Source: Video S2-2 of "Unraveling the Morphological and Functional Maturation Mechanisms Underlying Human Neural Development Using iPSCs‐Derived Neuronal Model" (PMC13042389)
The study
The authors reprogram epithelial cells from the urine of healthy donors into human induced pluripotent stem cells (hiPSCs), culture these with a combination of small molecules and proteins (SMP) meant to turn them into neurons, and study how the cells' shape and electrical function develop.

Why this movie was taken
It is part of the description of SMP-treated cultures at a late stage, 30 days in vitro; a separate movie shows cells kept in vehicle medium (neurobasal/B-27 with 0.1% DMSO) for the same time. The living cells were loaded for 30 minutes with Fluo-4 AM, a dye that reports calcium inside the cell (green, brighter when calcium rises). No stimulus during filming is described. Single panel, one field. Images were taken every 0.4 s for 3 min; the file has about two video frames per distinct image. The printed clock is hours:minutes:seconds and runs from 00:00:00 to 00:03:00. Scale bar 20 µm.

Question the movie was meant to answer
Does the calcium signal in these cells change over the 3 minutes, and if so, in which cells and with what timing relative to one another?

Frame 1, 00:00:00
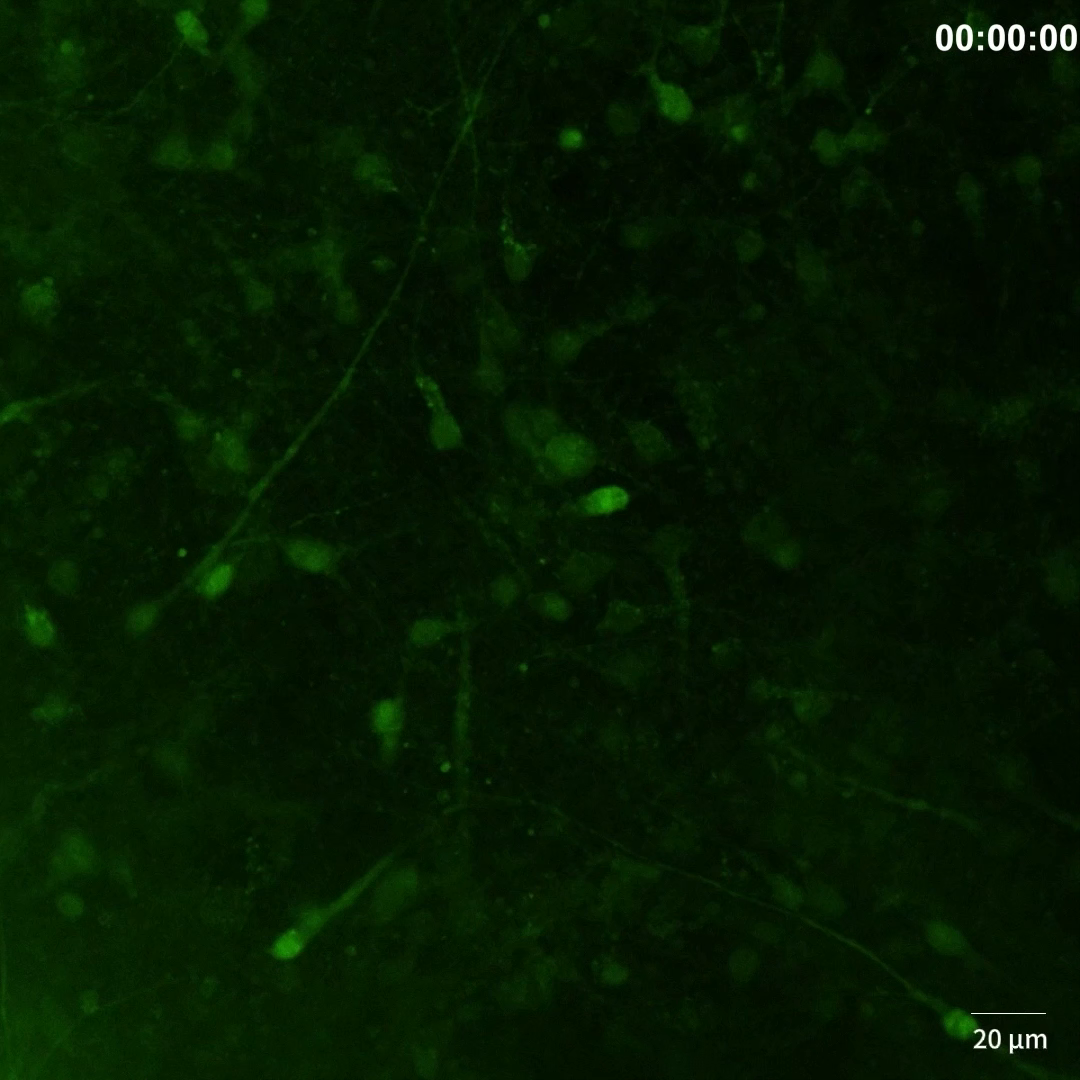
These human neurons, grown from reprogrammed urine cells through 30 days of SMP treatment, form a sparse network of small cell bodies, roughly 10 µm long, many of them tapering into a neurite. One neurite or bundle runs well over 100 µm past other cells, so the culture has wiring over which cells might signal, though Fluo-4 cannot show synapses. Living cells trap the dye when their esterases cleave its AM group, and it then brightens as cytosolic calcium binds.

A neuron at rest pumps calcium out or into the ER, holding it near 100 nM. In mature neurons, action potentials open voltage-gated calcium channels, so the soma brightens within a fraction of a second and dims over seconds as pumps clear the load; immature neurons and glia can also make slower waves from ER stores. With no stimulus described, the recording tests for spontaneous activity, and whether cells fire alone or together.

At the start, most somata hold a dim, even signal consistent with low calcium, while a few, including an oval cell near the centre, are several-fold brighter. That cell may be caught mid-transient, or may simply hold more dye or chronically raised calcium; only change over time can separate these.

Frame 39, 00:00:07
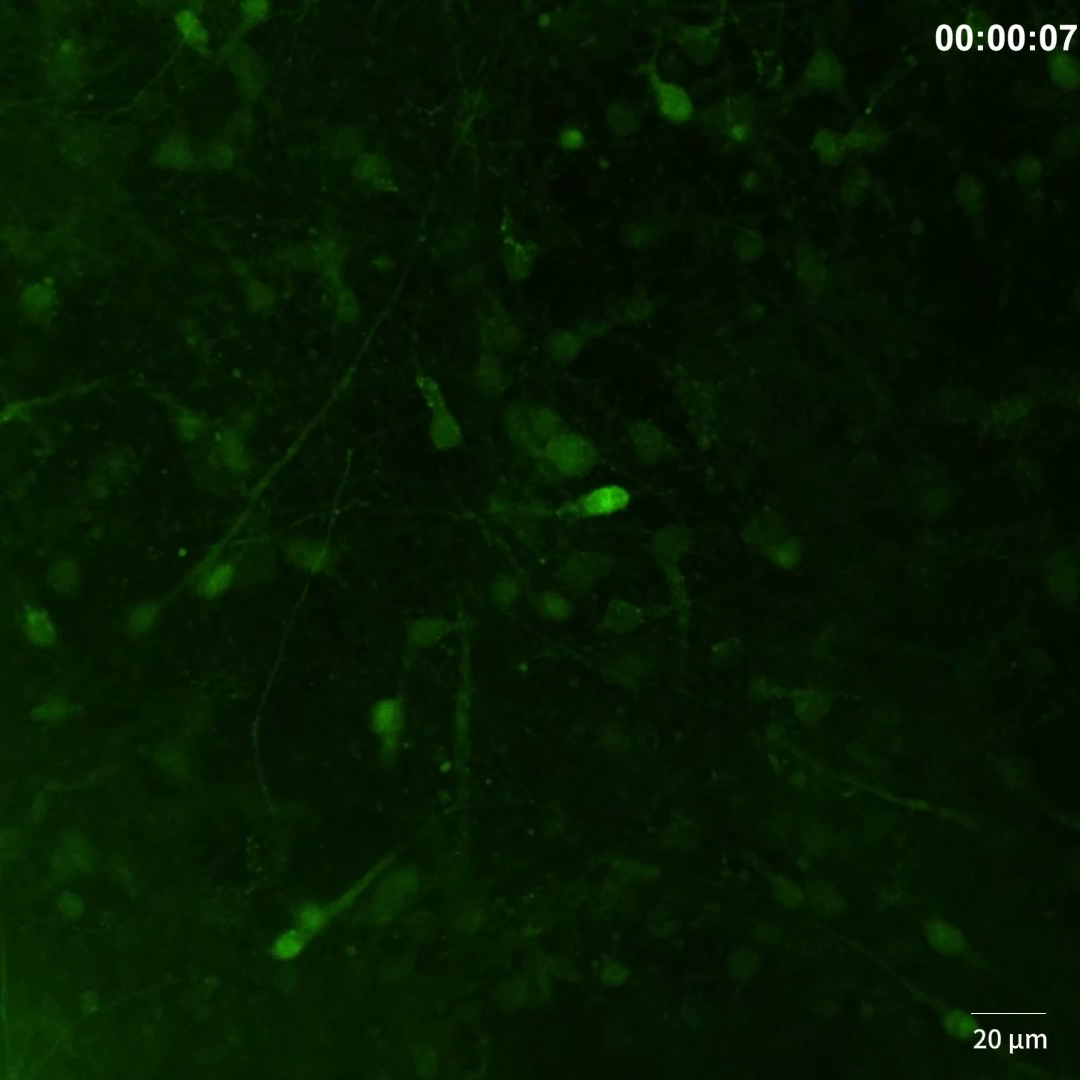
The oval central neuron fires a spontaneous calcium transient. Its signal sags over about 6 s, then more than doubles within roughly a second, above its starting level, and the neurite leaving its tapered end lights up for over 100 µm. That slow fall and abrupt rise fit clearance of an earlier load, then new entry through voltage-gated channels during one or more action potentials, though Fluo-4 does not record voltage and store release could contribute. The cell was therefore probably in the tail of a transient at the start, but even at its lowest it outshines most neighbours, so extra dye or a higher baseline may also contribute.

A second neuron fires within about half a second. Its thin neurite, crossing below the long one, becomes visible for over 100 µm and leads to a soma lying against the bright cell with a thick process, and that soma brightens too. One coincidence cannot show that the two neurons are connected.

Meanwhile the long neurite, a spindle-shaped cell near it, and the neuron by the scale bar with its process fade, probably recovering from earlier activity. Bleaching alone would not spare the steady neighbours. A few other cells also rise around 6 to 8 s, but much of the culture does not, so this is not a network-wide burst.

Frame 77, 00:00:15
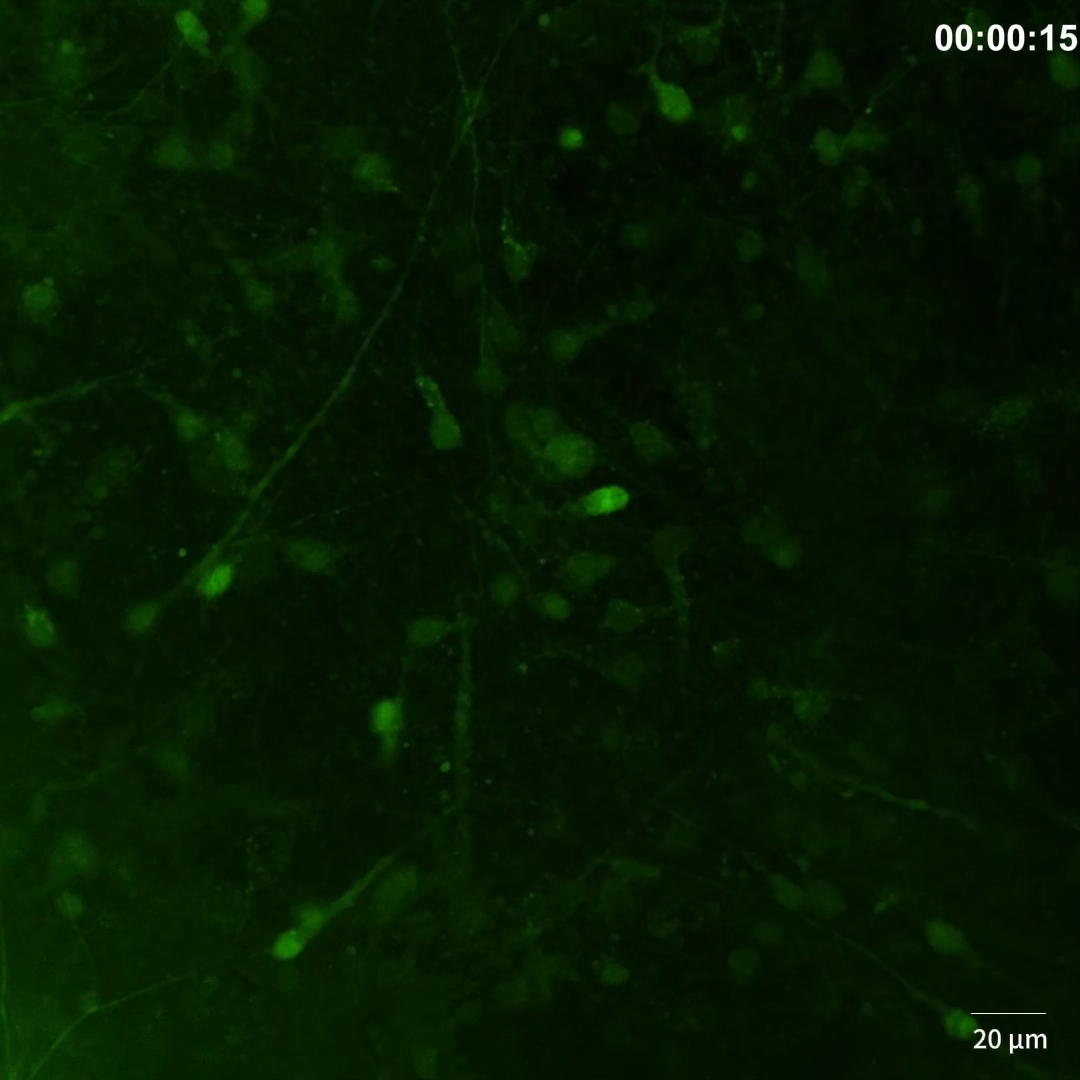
The central neuron completes its transient: calcium keeps building until about 10 s, then falls over more than 5 s as the cell probably pumps it out or into the ER. Its tapered neurite dims while the soma is still near its peak, as expected of thin processes, which have more membrane per volume. The other neuron's thin neurite likewise fades by about 11 to 12 s, well before its own soma has recovered.

Activity then appears elsewhere. The neuron by the scale bar and its process brighten again at about 10 s, then fade. The spindle-shaped cell rises in two steps, near 10 and 13 s, and the long neurite brightens by about 14 s along with fine branches at its far end. Their recovery makes bleaching a poor explanation for the earlier fading.

A bright round soma beside the vertical process pulses every 2 to 3 s, much faster than the central neuron, so cells here run on different clocks. With starts mostly seconds apart, this probably reflects independent or loosely coupled firing rather than direct synaptic following.

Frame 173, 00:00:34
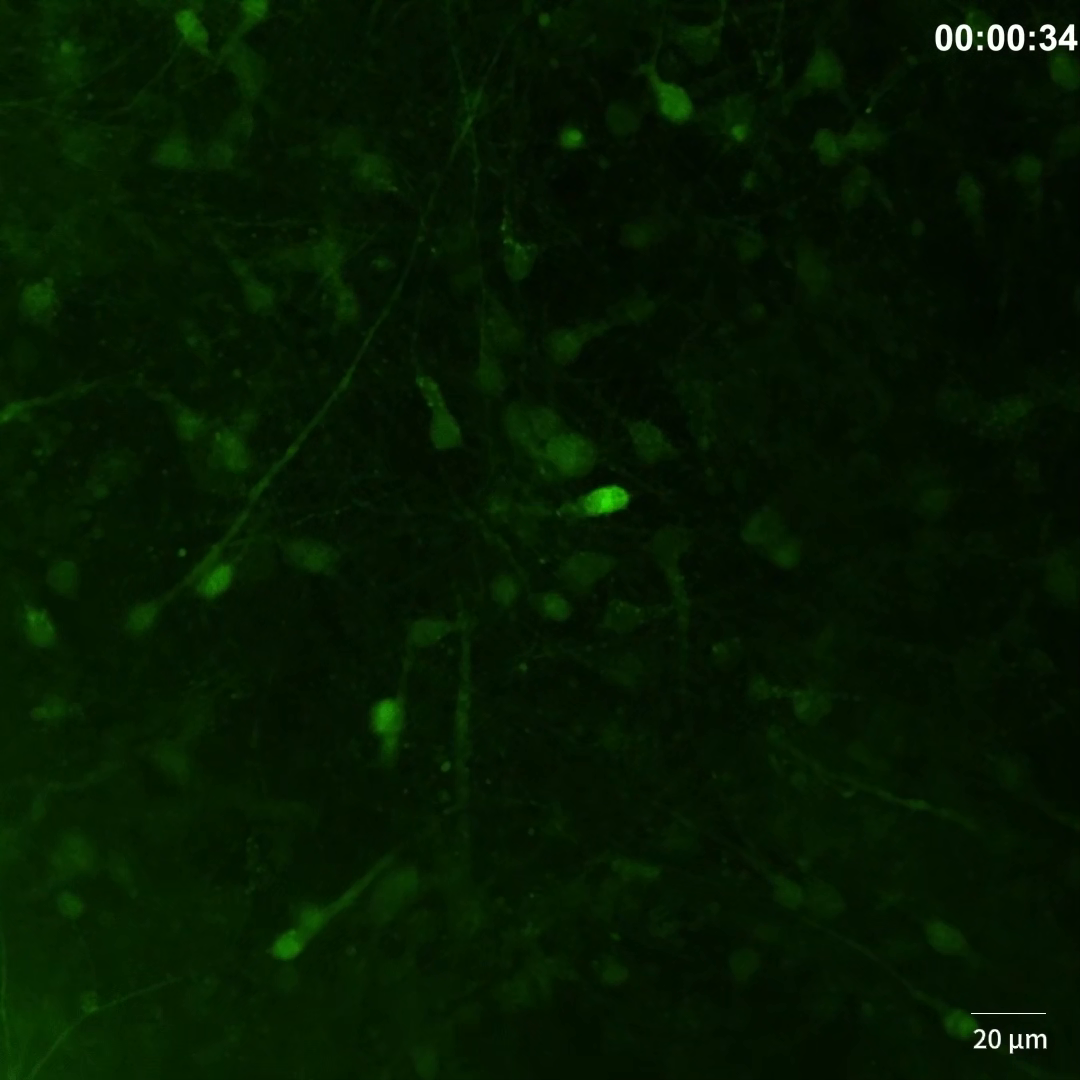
The central neuron now fires repeatedly and fairly regularly. Its calcium falls until about 18 s, jumps by 21 s, drains to a low near 32 s, and jumps again by 34 s. With the earlier rise near 7 s, that makes three events 12 to 14 s apart, each a fast rise and slow decay. This weakens the idea that it is simply a dye-rich cell. Such rhythm probably reflects intrinsic pacemaking, in which slow inward current triggers a burst and calcium-activated potassium channels help end it, but cyclic store release or rhythmic input could also produce it.

The neuron by the scale bar, some 170 µm away, jumps within about half a second of the central neuron near 19 to 20 s, but does not join its jump at 34 s by the end of this interval. The bipolar neuron with the thin neurite fires again at about 22 s, 2 to 3 s after the central neuron, which fits a separate cell on its own schedule.

A soma beyond the spindle-shaped cell brightens near 27 s, then dims by 31 s. The pulsing round soma changes mode: from about 24 s its pulses ride on a climbing level, as if calcium enters again before the last load is cleared. Different cells thus fire at different times, with no rhythm shared network-wide.

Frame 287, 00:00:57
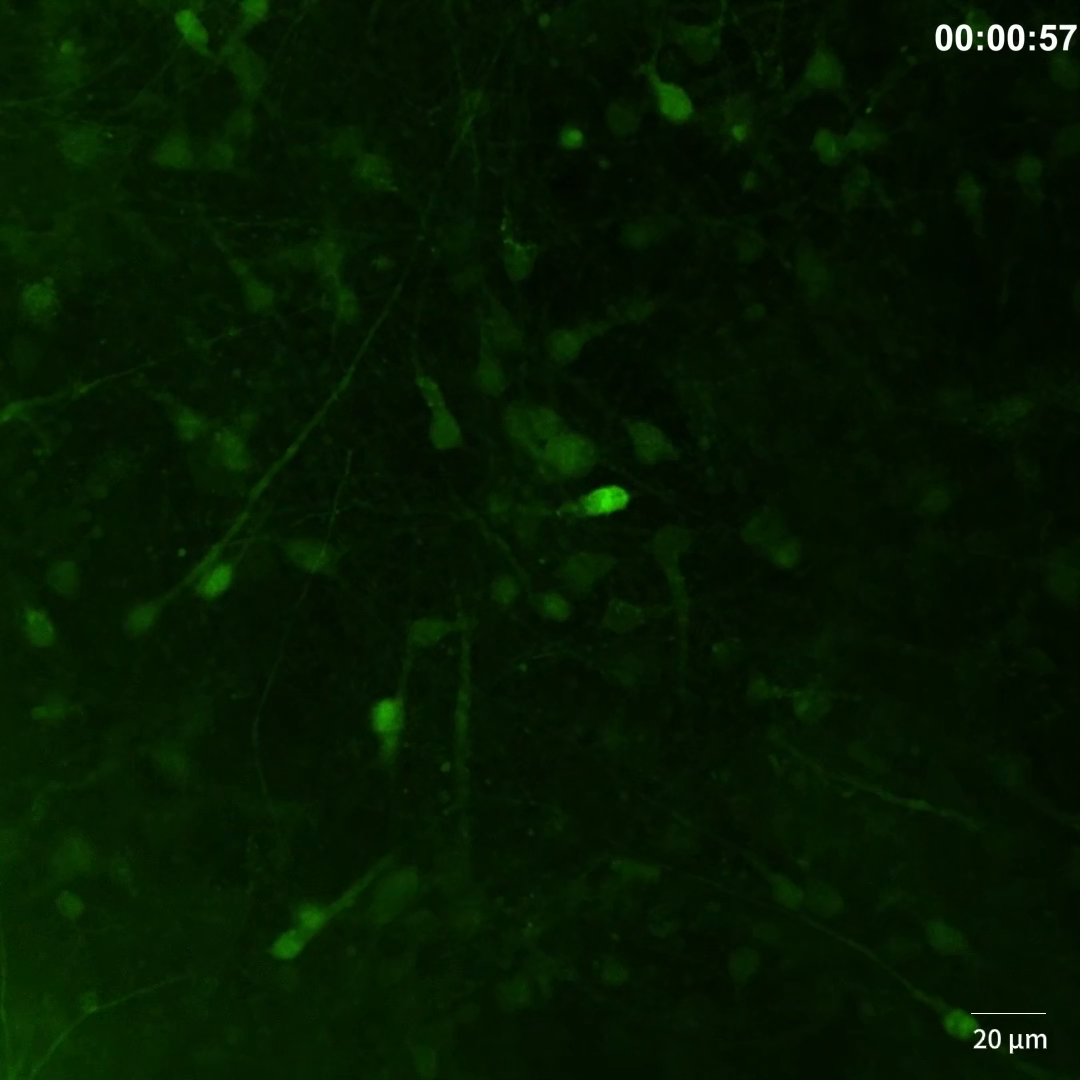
The central neuron keeps its rhythm. Its calcium drains to a low near 43 s, jumps at 44 to 45 s, declines through 49 to 53 s and rises again from about 54 s. Including earlier events, that is five rises 10 to 14 s apart, and the later recoveries are only partial. Such regularity still favours a pacemaker-like mechanism, perhaps repeated bursts ended by calcium-activated potassium current, though a store-release oscillator would look similar.

The neuron by the scale bar is a second clear oscillator. It fires near 36, 44 and 54 s, the last two within about half a second of the central neuron. That could mean shared input, or two similar rhythms drifting into step. The bipolar neuron with the thin neurite keeps its own schedule, firing near 39, 47, 54 and 57 s.

Other cells join in. A round soma near the cluster and its process brighten at 38 s and fade by 42 s. Between about 46 and 50 s several scattered somata fire brief transients within a few seconds, while the central neuron is already past its rise. The pulsing round soma has meanwhile fused its pulses into a steady high level by about 45 s. Activity is widespread but mostly staggered, not one burst.

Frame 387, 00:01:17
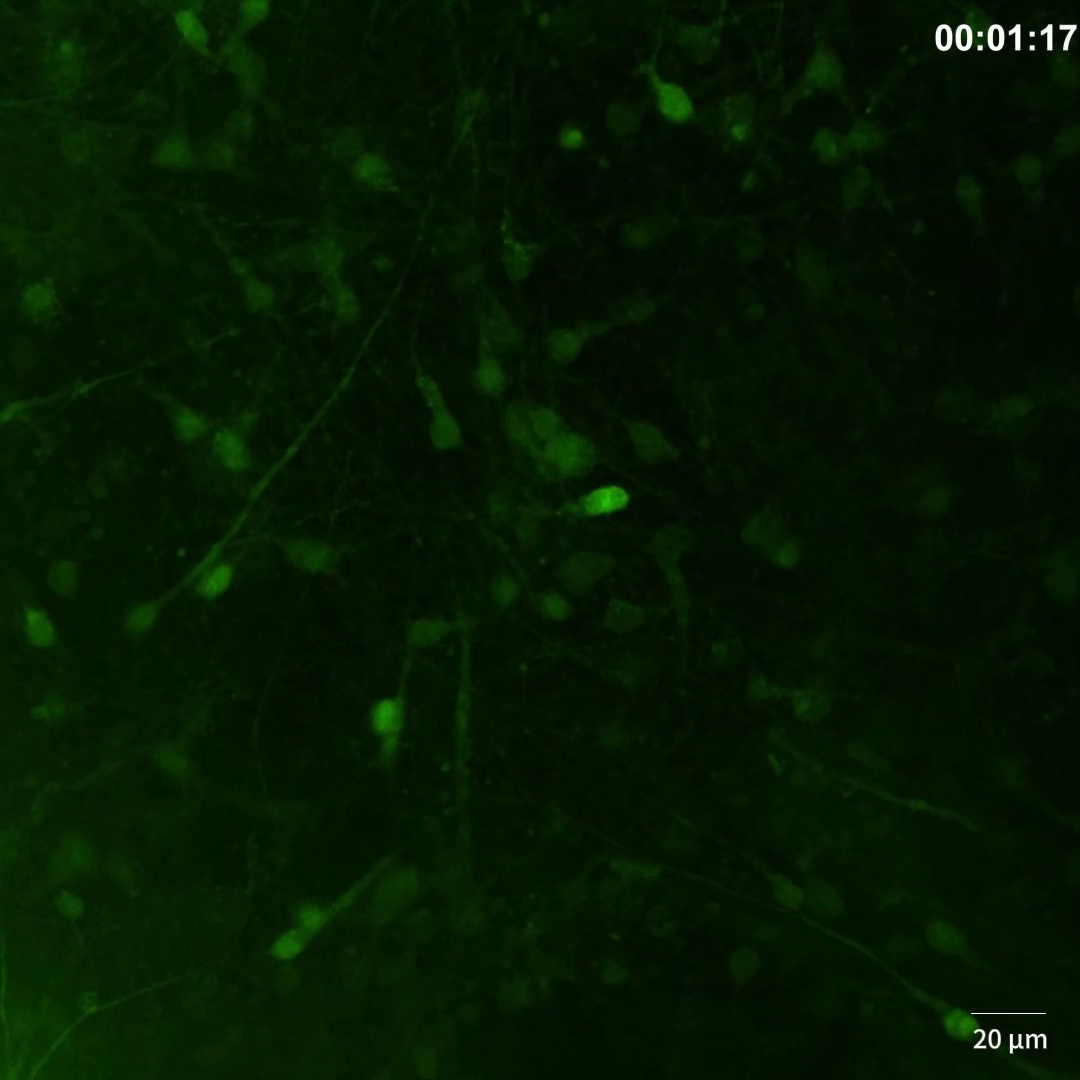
The central neuron keeps oscillating, but its calcium swings are shallower. Its signal eases after 57 s, rises at about 1:03 and is high to 1:07 with the tapered neurite lit, sags to a low near 1:14 and jumps again at 1:15 to 1:17. These gaps of 9 and 12 s fit the earlier rhythm, but each rise is now only about a third of the first. The smaller swings could mean that each burst now admits less calcium, or that the cell clears it less fully between bursts.

The neuron by the scale bar fires three more times, near 1:02, 1:09 and 1:16, with large swings. The thin neurite, quiet while the central neuron is high at 1:05 to 1:07, fires with its own soma at about 1:08.

Between about 1:13 and 1:17 many cells rise: the small soma just beyond the cell cluster, a cell inside the cluster, two somata near the long neurite, a soma farther off and both oscillators. About ten of 24 active cells begin within 3 s. They start one after another rather than together, and so many busy cells would sometimes overlap like this by chance, so it may reflect shared input but is not a clean network burst.

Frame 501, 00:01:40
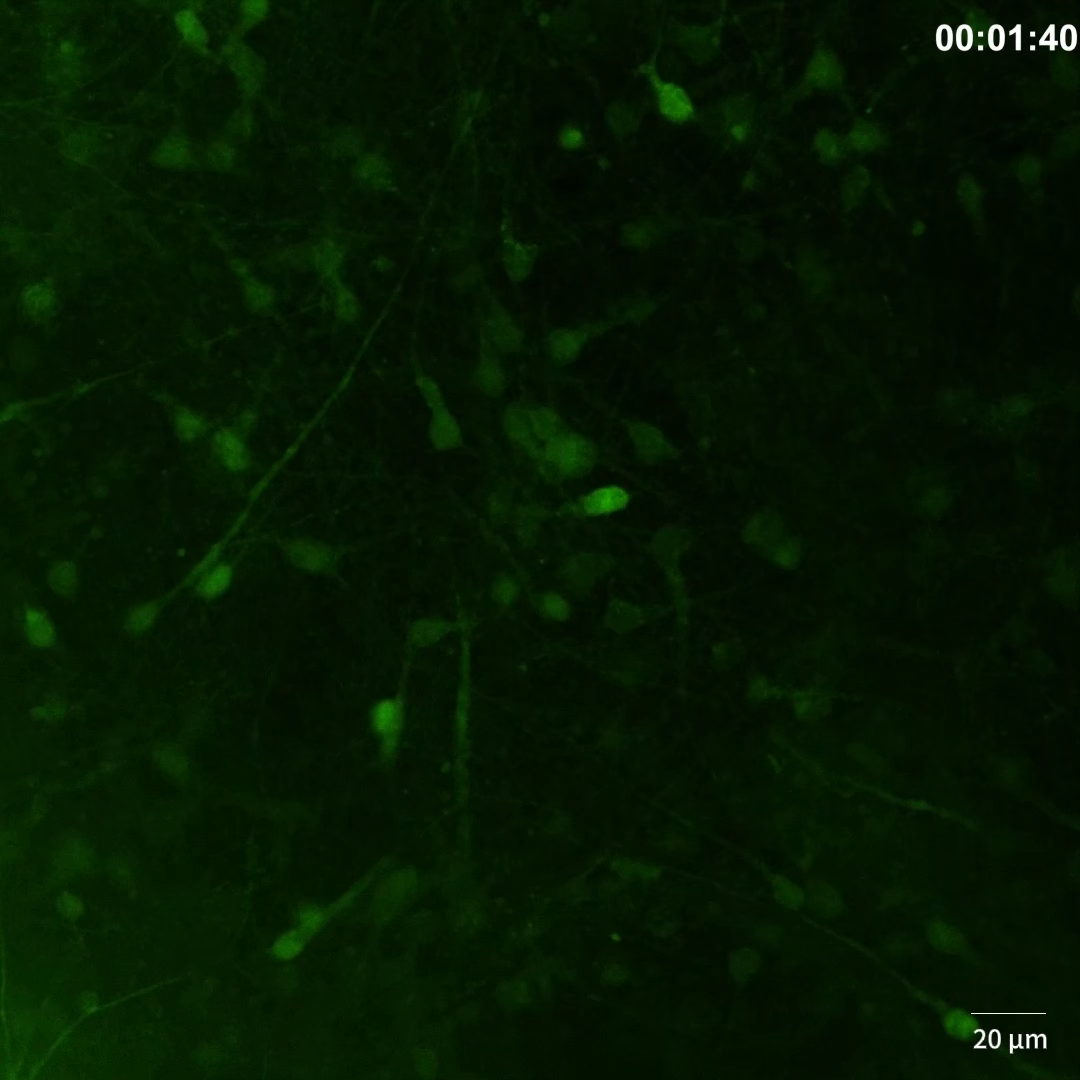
The central neuron cycles faster and with shallow swings. After its rise near 1:15 it jumps again at about 1:22 and 1:30, intervals of 6 to 9 s instead of the earlier 10 to 14 s, then drains slowly to 1:40. Its lows are now clearly above those of the first half minute, so calcium probably enters again before pumps have cleared the last load. The neuron by the scale bar rises near 1:22 and 1:31, each within about half a second of the central neuron, then again alone near 1:36.

The somata that rose together at 1:13 to 1:17 now separate. The small one beyond the cluster and the one farther off have both dimmed by 1:24, so these were brief transients. The small soma then fires a second, equally large transient at about 1:31, a cell in the cluster fires near 1:28, and the farther soma shows only a weak bump. One of the two somata beside the long neurite and its neighbour fire again near 1:40. A soma far from them, silent until now, fires its first large transient at about 1:36. These different sequels weaken the case that shared input drove the earlier grouping.

